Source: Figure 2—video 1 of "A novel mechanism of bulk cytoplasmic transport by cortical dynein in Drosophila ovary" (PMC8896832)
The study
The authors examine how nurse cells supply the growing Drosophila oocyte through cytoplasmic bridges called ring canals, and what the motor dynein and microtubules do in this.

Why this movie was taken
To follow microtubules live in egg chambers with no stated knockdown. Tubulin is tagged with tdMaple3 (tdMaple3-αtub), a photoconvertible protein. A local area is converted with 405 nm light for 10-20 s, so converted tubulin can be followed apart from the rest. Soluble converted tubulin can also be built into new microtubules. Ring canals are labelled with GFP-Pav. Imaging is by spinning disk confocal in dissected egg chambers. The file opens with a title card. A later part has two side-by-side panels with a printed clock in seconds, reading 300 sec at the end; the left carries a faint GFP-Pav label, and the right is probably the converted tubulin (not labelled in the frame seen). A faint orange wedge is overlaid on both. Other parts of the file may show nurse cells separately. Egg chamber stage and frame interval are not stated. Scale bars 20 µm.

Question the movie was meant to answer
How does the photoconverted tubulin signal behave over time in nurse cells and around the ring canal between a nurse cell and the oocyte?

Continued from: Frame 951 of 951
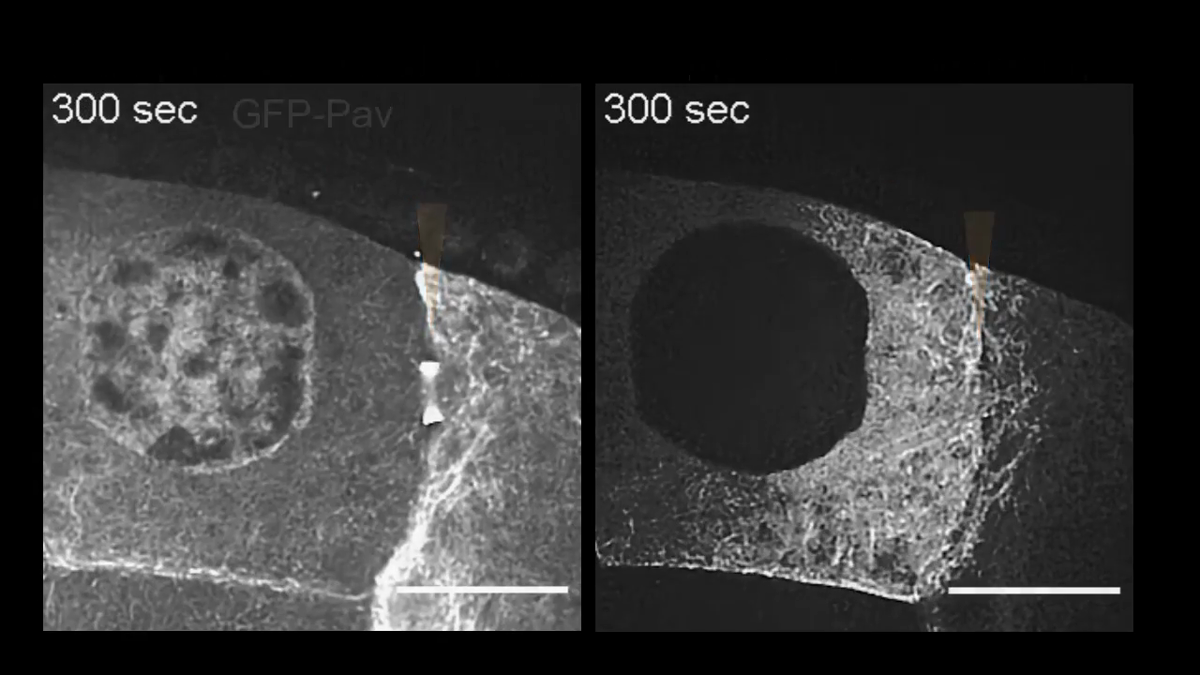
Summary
Drosophila nurse cells supply the oocyte through ring canals. Photoconverting tubulin marks both existing microtubules and free dimers. In the first egg chamber, conversion at 0 s marked a dense patch about 30 µm across where several nurse cells meet. Diffuse tubulin, probably free dimers, outlined two cells by 60 s and was nearly even within and between them by 460 s, while neighbours stayed dimmer to 1200 s. The patch's filaments rearranged within about 100 s, and bright pieces moved and buckled outside it: a rod drifting in the lower cell (20-140 s), a hook in the upper cell (130-360 s), a wavy filament in the left cell (380-580 s). Turnover, bleaching and a probable focal shift contribute to the thinning.

In the second chamber, conversion was in a nurse cell touching the oocyte. Near 0 s, converted filaments stopped at the border. Faint strands reached through the GFP-Pav-marked canal by 20-45 s, signal rose steeply just beyond it from 75 s, and a bowed filament spanned the opening at 95-110 s. The border just above and below the canal filled only after about 130 s, and filaments reached 6-7 µm in by 290-300 s. Deeper cytoplasm gained only a faint haze. The canal stayed about 5.5 µm wide. Clock resets were replays.

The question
The movie answers this largely. In nurse cells, converted signal separates into a fast-spreading haze and bright microtubules that change shape and position over minutes (frames 305, 415, 539, 623). Around the ring canal, converted filaments are absent from the oocyte at the start (frames 733, 813), then appear first opposite the canal and spread along the anterior cortex (frames 811, 871, 933, 951). The canal-first order, and converted polymer lying in the opening, favour entry of intact microtubules, but no single filament is followed from cell to cell, and some rebuilding from dimers remains possible. This movie does not test the driving force. In the study's own dynein heavy chain knockdown movie, the haze spreads similarly but the filament pattern hardly changes over about 16 minutes, whereas here it is lost within a few minutes. That points to dynein in nurse cells; it does not separate sliding from flow at the canal.

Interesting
1. Converted haze remains unequal between nurse cells at 1200 s (frame 415), the large dim neighbour still slowly brightening, and unconverted tubulin differs sharply between sisters (frame 715). Some pairs may lack a direct open canal, or exchange may be slow; expression and initial conversion may also differ. The difference is clear, its cause uncertain. Convert one cell at a time and map canals in three dimensions.

2. Converted filaments stay mostly within 6-7 µm of the anterior border and come to lie along the oocyte's existing microtubule strands, away from the canal (frames 871, 951). The dense anterior network may capture or trap arrivals. I am fairly sure of the pattern for 300 s, not of trapping. Track longer in three dimensions, with that network disrupted.

3. Single microtubules buckle and straighten repeatedly while staying in one place, as beside the upper cell's nucleus at 950-1130 s (frame 623). Motors pushing a filament held at one end could do this. I am fairly sure of the shape changes, less that it is one filament throughout. Image faster in three dimensions, with and without dynein.

